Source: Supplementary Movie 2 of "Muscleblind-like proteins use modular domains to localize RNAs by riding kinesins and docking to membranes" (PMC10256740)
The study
The authors use live imaging, recruitment assays and cell fractionation in neurons and muscle cell lines to ask how MBNL proteins, which bind and localize mRNAs, are moved and positioned inside cells.

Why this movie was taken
It is part of the basic description of how MBNL1 behaves in living muscle precursor cells. Mouse C2C12 myoblasts stably express one of four EGFP-tagged MBNL1 isoforms. White is EGFP-MBNL1; there is no separate marker for nucleus, membranes or RNA. Four panels, labelled in the frames: 40 kD (top left), 41 kD (top right), 42 kD (bottom left), 43 kD (bottom right). The isoforms differ in their exons, including exon 5, which contains a nuclear localization signal. Imaged on a Zeiss LSM 880 with Airyscan, 100x oil objective. Playback is 60 frames per second; the methods give 10 frames per second for 60 s for C2C12 imaging, but it is unsure that this applies here. No clock is printed. Scale bar 5 µm in each panel.

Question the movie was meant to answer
Where in the cell is each MBNL1 isoform, does its signal form distinct particles, and how, if at all, do these move over time?

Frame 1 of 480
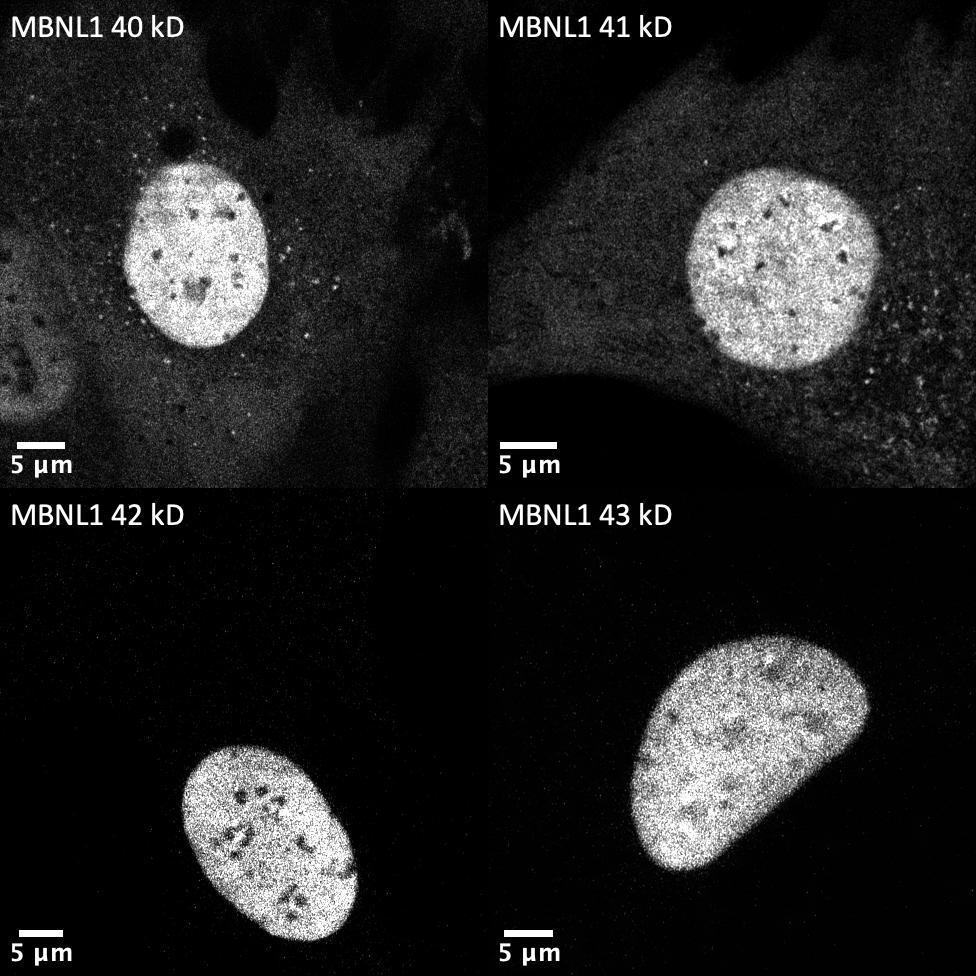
MBNL1 is an RNA-binding protein whose zinc fingers grip YGCY-type motifs. Other work shows that it regulates splicing in the nucleus and the localization and stability of mRNAs in the cytoplasm, so how it is shared between the two compartments shapes which job it can do. Exon 5 adds a nuclear localization signal that favours import; in published isoform maps the 42 and 43 kD forms carry it and the 40 and 41 kD forms lack it.

The myoblasts here fit that division. All four isoforms concentrate in the nucleoplasm, but 40 and 41 kD also fill the cytoplasm with a diffuse pool plus discrete puncta, while 42 and 43 kD leave almost no signal outside the nucleus. Exon 5 is therefore not needed for nuclear entry, but probably shifts the balance strongly. The 40 kD puncta scatter around the nucleus; the 41 kD puncta crowd the cytoplasm on one side of it. They are probably RNA–protein granules, though without an RNA marker they could be vesicle-associated protein or aggregates. Small nuclear regions exclude MBNL1, probably nucleoli or dense heterochromatin.

One frame cannot show motion. The movie will test whether the puncta jiggle by diffusion, stay tethered, or make directed runs, as motor-driven cargo would.

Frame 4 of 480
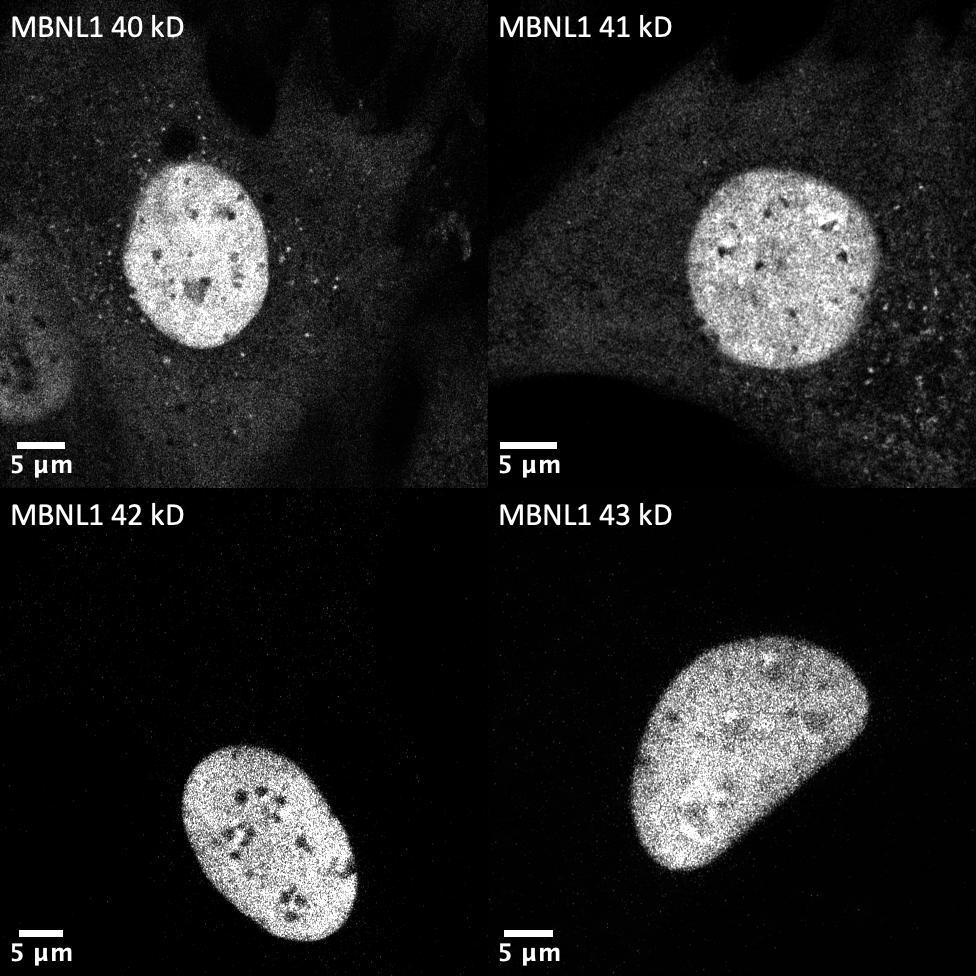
MBNL1 keeps the same distribution over these three frame steps, with no visible exchange between nucleus and cytoplasm. The nuclear pockets that exclude it also hold their places, as chromatin-bound or nucleolar structures would.

The useful result is that the brighter 40 and 41 kD puncta persist. The same spots can be found again beside the nucleus, including the pair below and beside the 41 kD nucleus, having shifted by no more than a few tenths of a micrometre. They are therefore real particles, not the grainy detector noise that changes from frame to frame. If the interval is about 0.3 s, a free EGFP-MBNL1 molecule would typically diffuse micrometres, so these spots are probably larger assemblies or tethered material.

This does not exclude transport: a motor moving at about 1 µm/s would carry cargo only about 0.3 µm in that time. The 42 and 43 kD forms still show no convincing cytoplasmic particles.

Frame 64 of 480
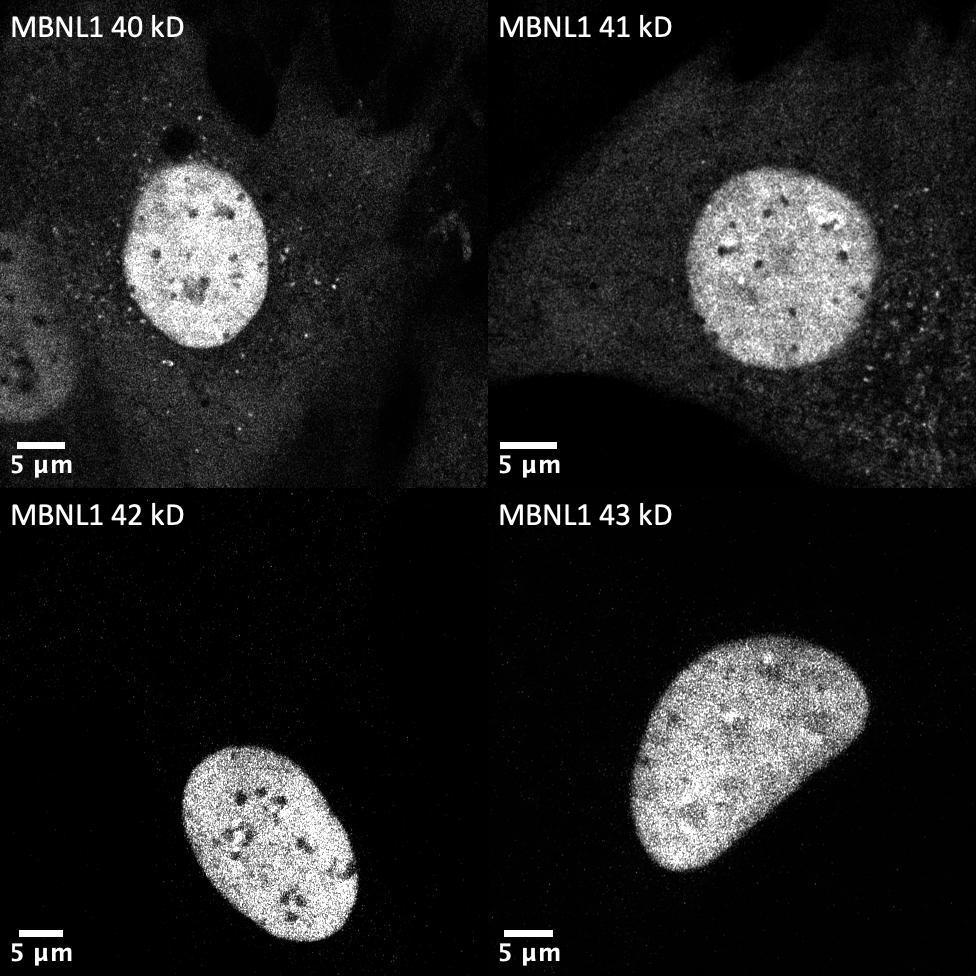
The 40 and 41 kD particles now separate into a held population and a mobile one. The bright spot farthest out beside the 40 kD nucleus, the one above it and the close pair beside the 41 kD nucleus all stay within about half a micrometre of where they were. If this interval is about 6 s, steady motor transport at 1 µm/s would have carried them about 6 µm, so these particles are probably tethered to cytoskeleton or membrane, or caged by crowded cytoplasm.

The lobe of cytoplasm below the 40 kD nucleus is looser. Several puncta there shift by 0.6 to 1.1 µm, in different directions, as local diffusion would produce. Among them a round MBNL1-free body about 0.9 µm across, probably a vesicle or lipid droplet, travels about 2.4 µm sideways, most of it in a single stretch of about 36 frames. Something in this cytoplasm can therefore move over micrometres, but MBNL1 is excluded from it. Dimmer 41 kD puncta rearrange within their crowded zone.

The excluded nuclear pockets hold steady, and 42 and 43 kD remain nuclear, with no sign of net export.

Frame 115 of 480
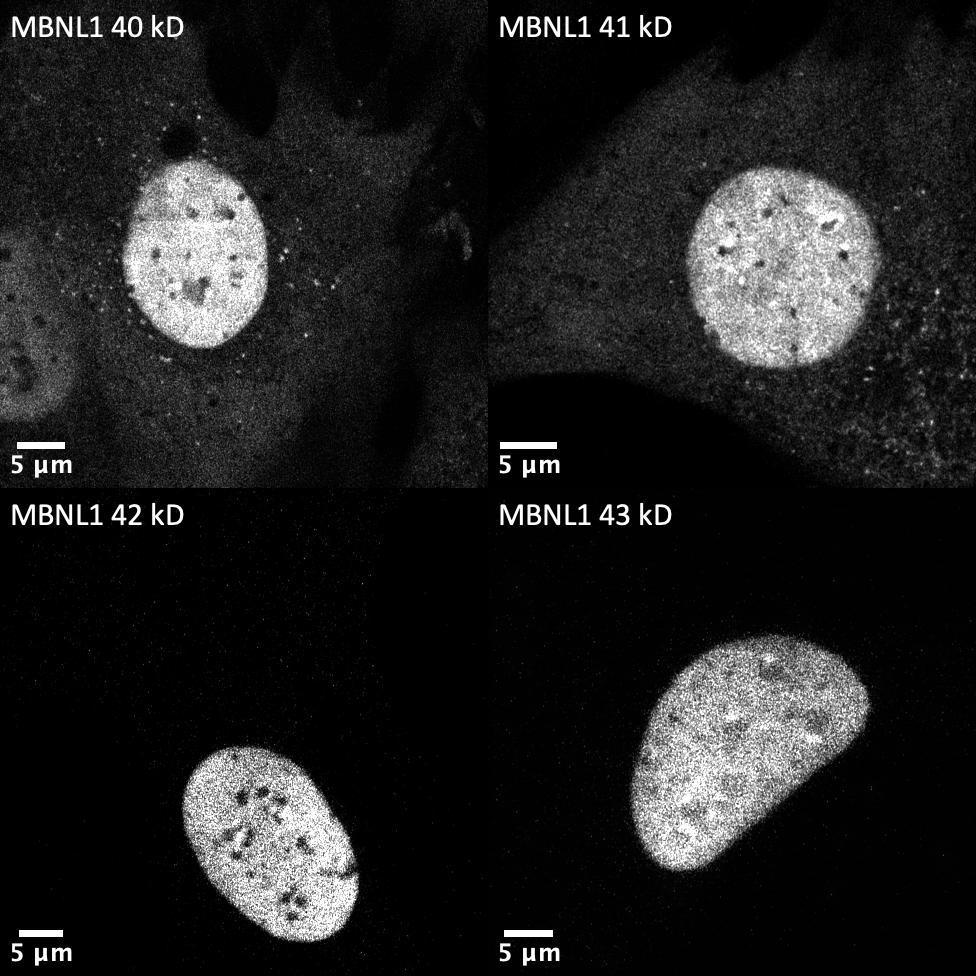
The held population of 40 and 41 kD particles keeps its places for a second interval, which strengthens the case for tethering or caging. The outermost pair beside the 40 kD nucleus, and the isolated bright spot and close pair beside the 41 kD nucleus, are still within about half a micrometre of where they were. If 51 frames is about 5 s, sustained motor transport would have shown.

The mobile puncta keep wandering. Those in the lobe below the 40 kD nucleus stay about as numerous and shift by up to 0.9 µm without a common direction, while the MBNL1-free body among them goes back and forth and ends less than a micrometre away. The fine 41 kD puncta rearrange inside the same zone without spreading into the rest of the cytoplasm.

In the 41 kD nucleus, an MBNL1-poor patch below and left of centre starts to fill in while the region just inward of it loses MBNL1, as if the patch were shifting by about a micrometre. Chromatin moving within the nucleus would do this, and so could a small change of depth. The 42 and 43 kD nuclei show no change beyond noise, and the isoform division between compartments holds.

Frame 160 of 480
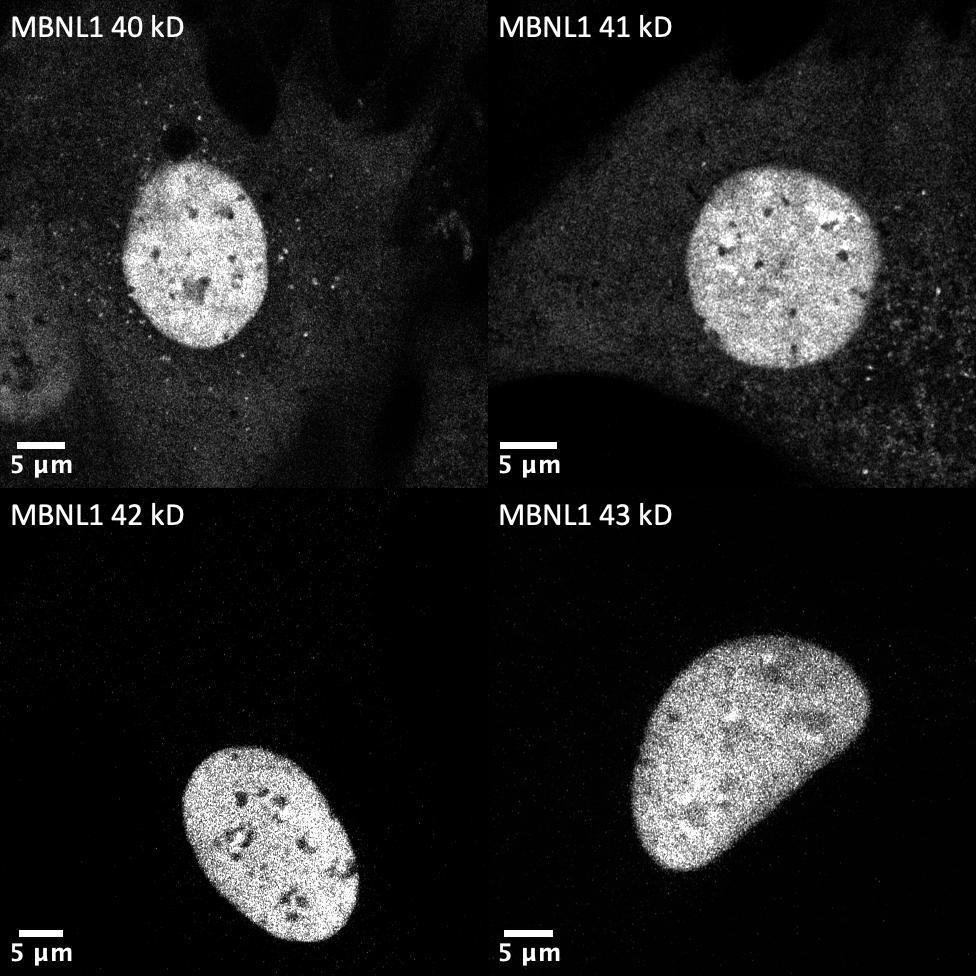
The held 40 and 41 kD particles still show confinement rather than transport. Through a third interval, the pairs beside the 40 kD nucleus and the isolated spot and close pair beside the 41 kD nucleus stay in essentially the same places. To the left of the 40 kD nucleus the dim puncta become only slightly fewer, so most are retained.

The clearest mover is the MBNL1-free body below the 40 kD nucleus. It resumes and covers about 2.5 µm along a nearly straight path, reaching about 1 µm/s if 10 frames per second applies. That is a motor-like pace, so an organelle run is a good guess. Two MBNL1 puncta in the same lobe shift by about 1.1 µm, but in different directions.

The 41 kD nucleus finishes the local shift of its MBNL1-poor patch, while the bright patch by the upper-right pocket keeps its area. The lowest outlying 41 kD spot gains brightness without moving. That fits a granule rising into the optical section, so a slight depth change in this cell could contribute to the nuclear change. The 42 and 43 kD nuclei are unchanged, and the isoform division holds.

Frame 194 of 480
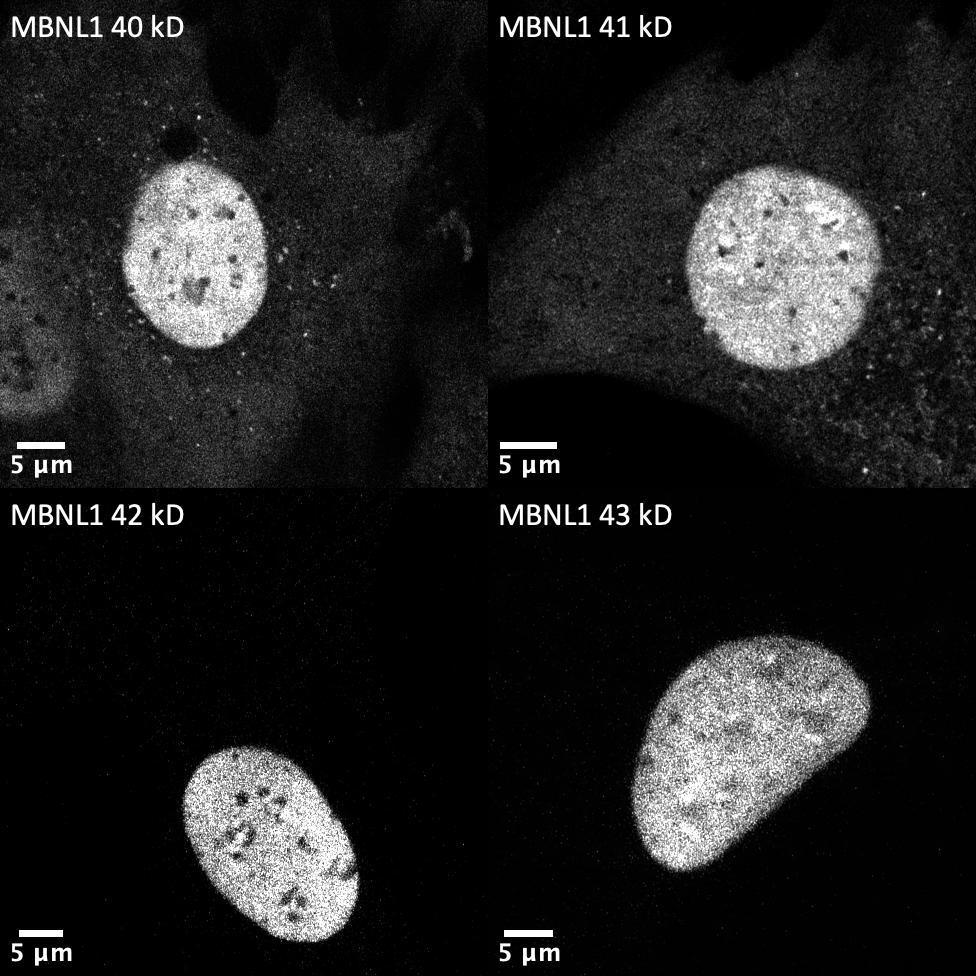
MBNL1 particles in the held population stay confined through another interval of roughly 3 s, if the 10 frames per second rate applies. The 40 kD pairs beside the nucleus and the outlying 41 kD spots, including the lowest one, remain in place, again favouring tethering or caging over sustained transport. The MBNL1-free body below the 40 kD nucleus has stopped, moving less than 0.1 µm after its run. Stop-and-go movement of this kind suits an organelle that engages motors intermittently. The puncta around it still drift by 0.3 to 0.9 µm.

In the crowded 41 kD zone, some bright puncta dim and the signal looks more mesh-like, with small dark gaps. MBNL1 may be filling cytosol between organelles that exclude it, with granules shifting among them, but no membrane marker tests this.

In the 41 kD nucleus, a faint MBNL1-poor line begins to show across the middle by the end of the interval, perhaps a shift of chromatin or a shallow fold of the envelope. The 42 and 43 kD nuclei do not change, and no net exchange between compartments is evident.

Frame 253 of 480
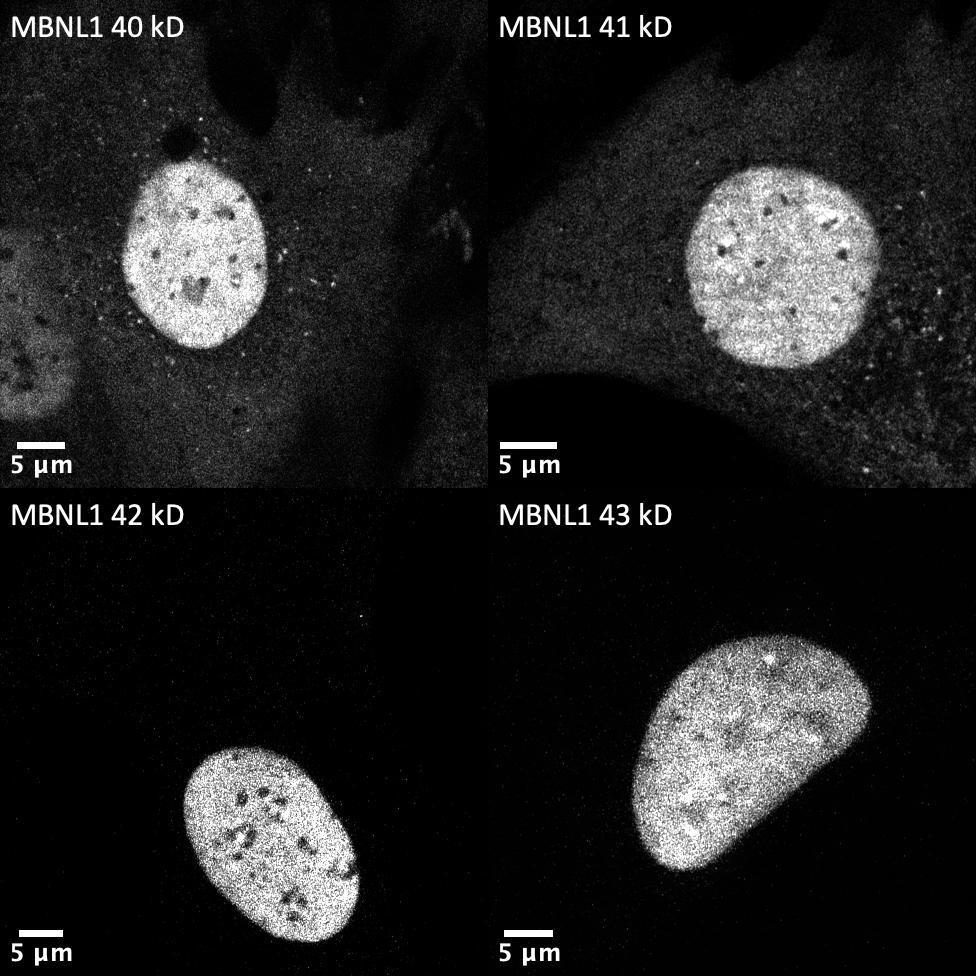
The 40 and 41 kD particles remain split between held and wandering ones over these 59 frames (about 6 s if the stated rate applies). The 40 kD pairs beside the nucleus and the outer 41 kD spots, including the lowest, hold their places again, so tethering or caging remains the best explanation for them.

Below the 40 kD nucleus, one punctum moves about 1.3 µm, and another travels out and largely back, covering about 2.4 µm of path for 0.9 µm of net shift. The MBNL1-free body does the same on a smaller scale. Reversals like these look more like diffusion in loose cytoplasm than like a run along a track. In the 41 kD cell, bright puncta beside the nucleus stay about as numerous, while those farther out become fewer, consistent with granules moving locally out of focus.

In the 40 kD nucleus, MBNL1 partly fills a pocket near the edge and thins out at a site about 2 µm closer to the envelope, a slow local rearrangement. The 42 and 43 kD nuclei are unchanged. A speck outside the 42 kD nucleus does not persist, so it is not evidence of a cytoplasmic granule.

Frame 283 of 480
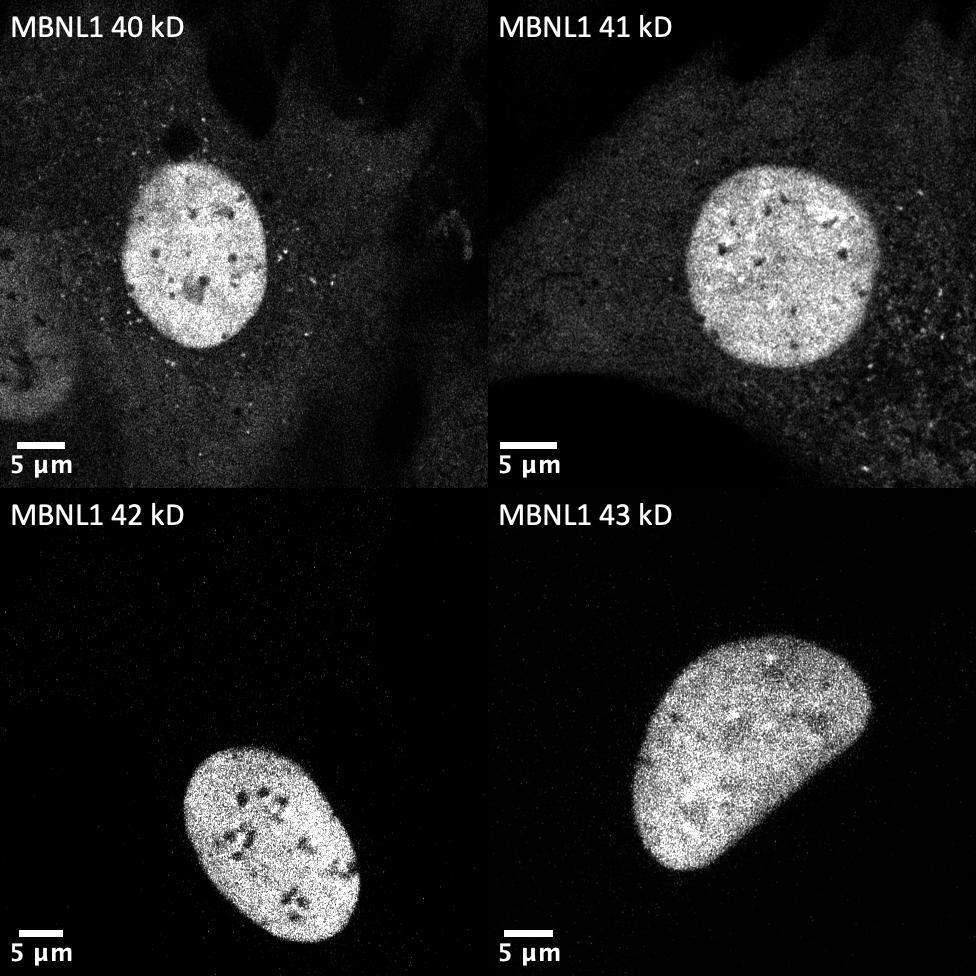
The 40 kD particles stay where they were over these 30 frames (about 3 s if 10 frames per second applies). The pairs beside the nucleus, the group just below its lower left and the bright punctum off its lower right all hold their places and can be followed throughout. No delivery of new granules to these sites is visible, so what is there is being retained rather than replaced. Farther below the nucleus, two puncta drift by about 0.7 µm in their looser surroundings, while the MBNL1-free body among them stays put.

The 41 kD particles keep the same zone. The lowest outlying spot persists, while fine puncta nearer the nucleus reshuffle and cannot be followed individually.

In the 41 kD nucleus, the MBNL1-poor line across the middle remains shallow and the bright patch by the upper-right pocket keeps its size. The 42 and 43 kD nuclei show no change beyond noise. The isoform division between nucleus and cytoplasm is unchanged.

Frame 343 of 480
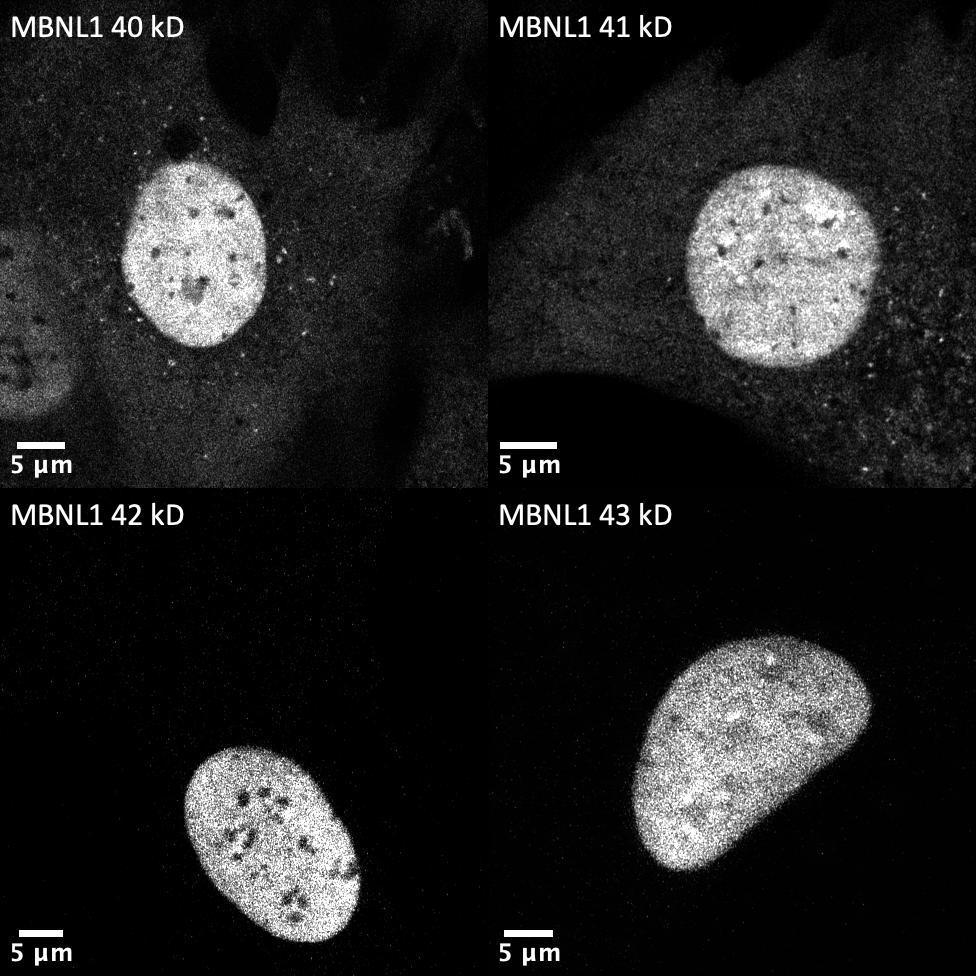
The 41 kD nucleus changes most here, and the change is internal: MBNL1 redistributes while the nuclear outline stays put. The bright patch by the upper-right pocket spreads by nearly a fifth in area, to almost 5 µm², and stays enlarged. The MBNL1-poor band across the middle deepens to about 15% below its surroundings, and a region near the lower-left edge loses about a sixth of its MBNL1. This could be a shallow fold of the nuclear envelope entering the optical section, or chromatin shifting to exclude MBNL1 from some sites while others take it up. A slight depth change is also possible, although the lowest outlying cytoplasmic spot stays in focus.

The held particles remain confined over about 6 s, if 10 frames per second applies: the 40 kD pairs beside the nucleus and the close 41 kD pair below and beside its nucleus are where they have been all along. Puncta in the lobe below the 40 kD nucleus keep wandering by about half a micrometre, and the MBNL1-free body moves about 1 µm. The 42 and 43 kD nuclei do not rearrange.

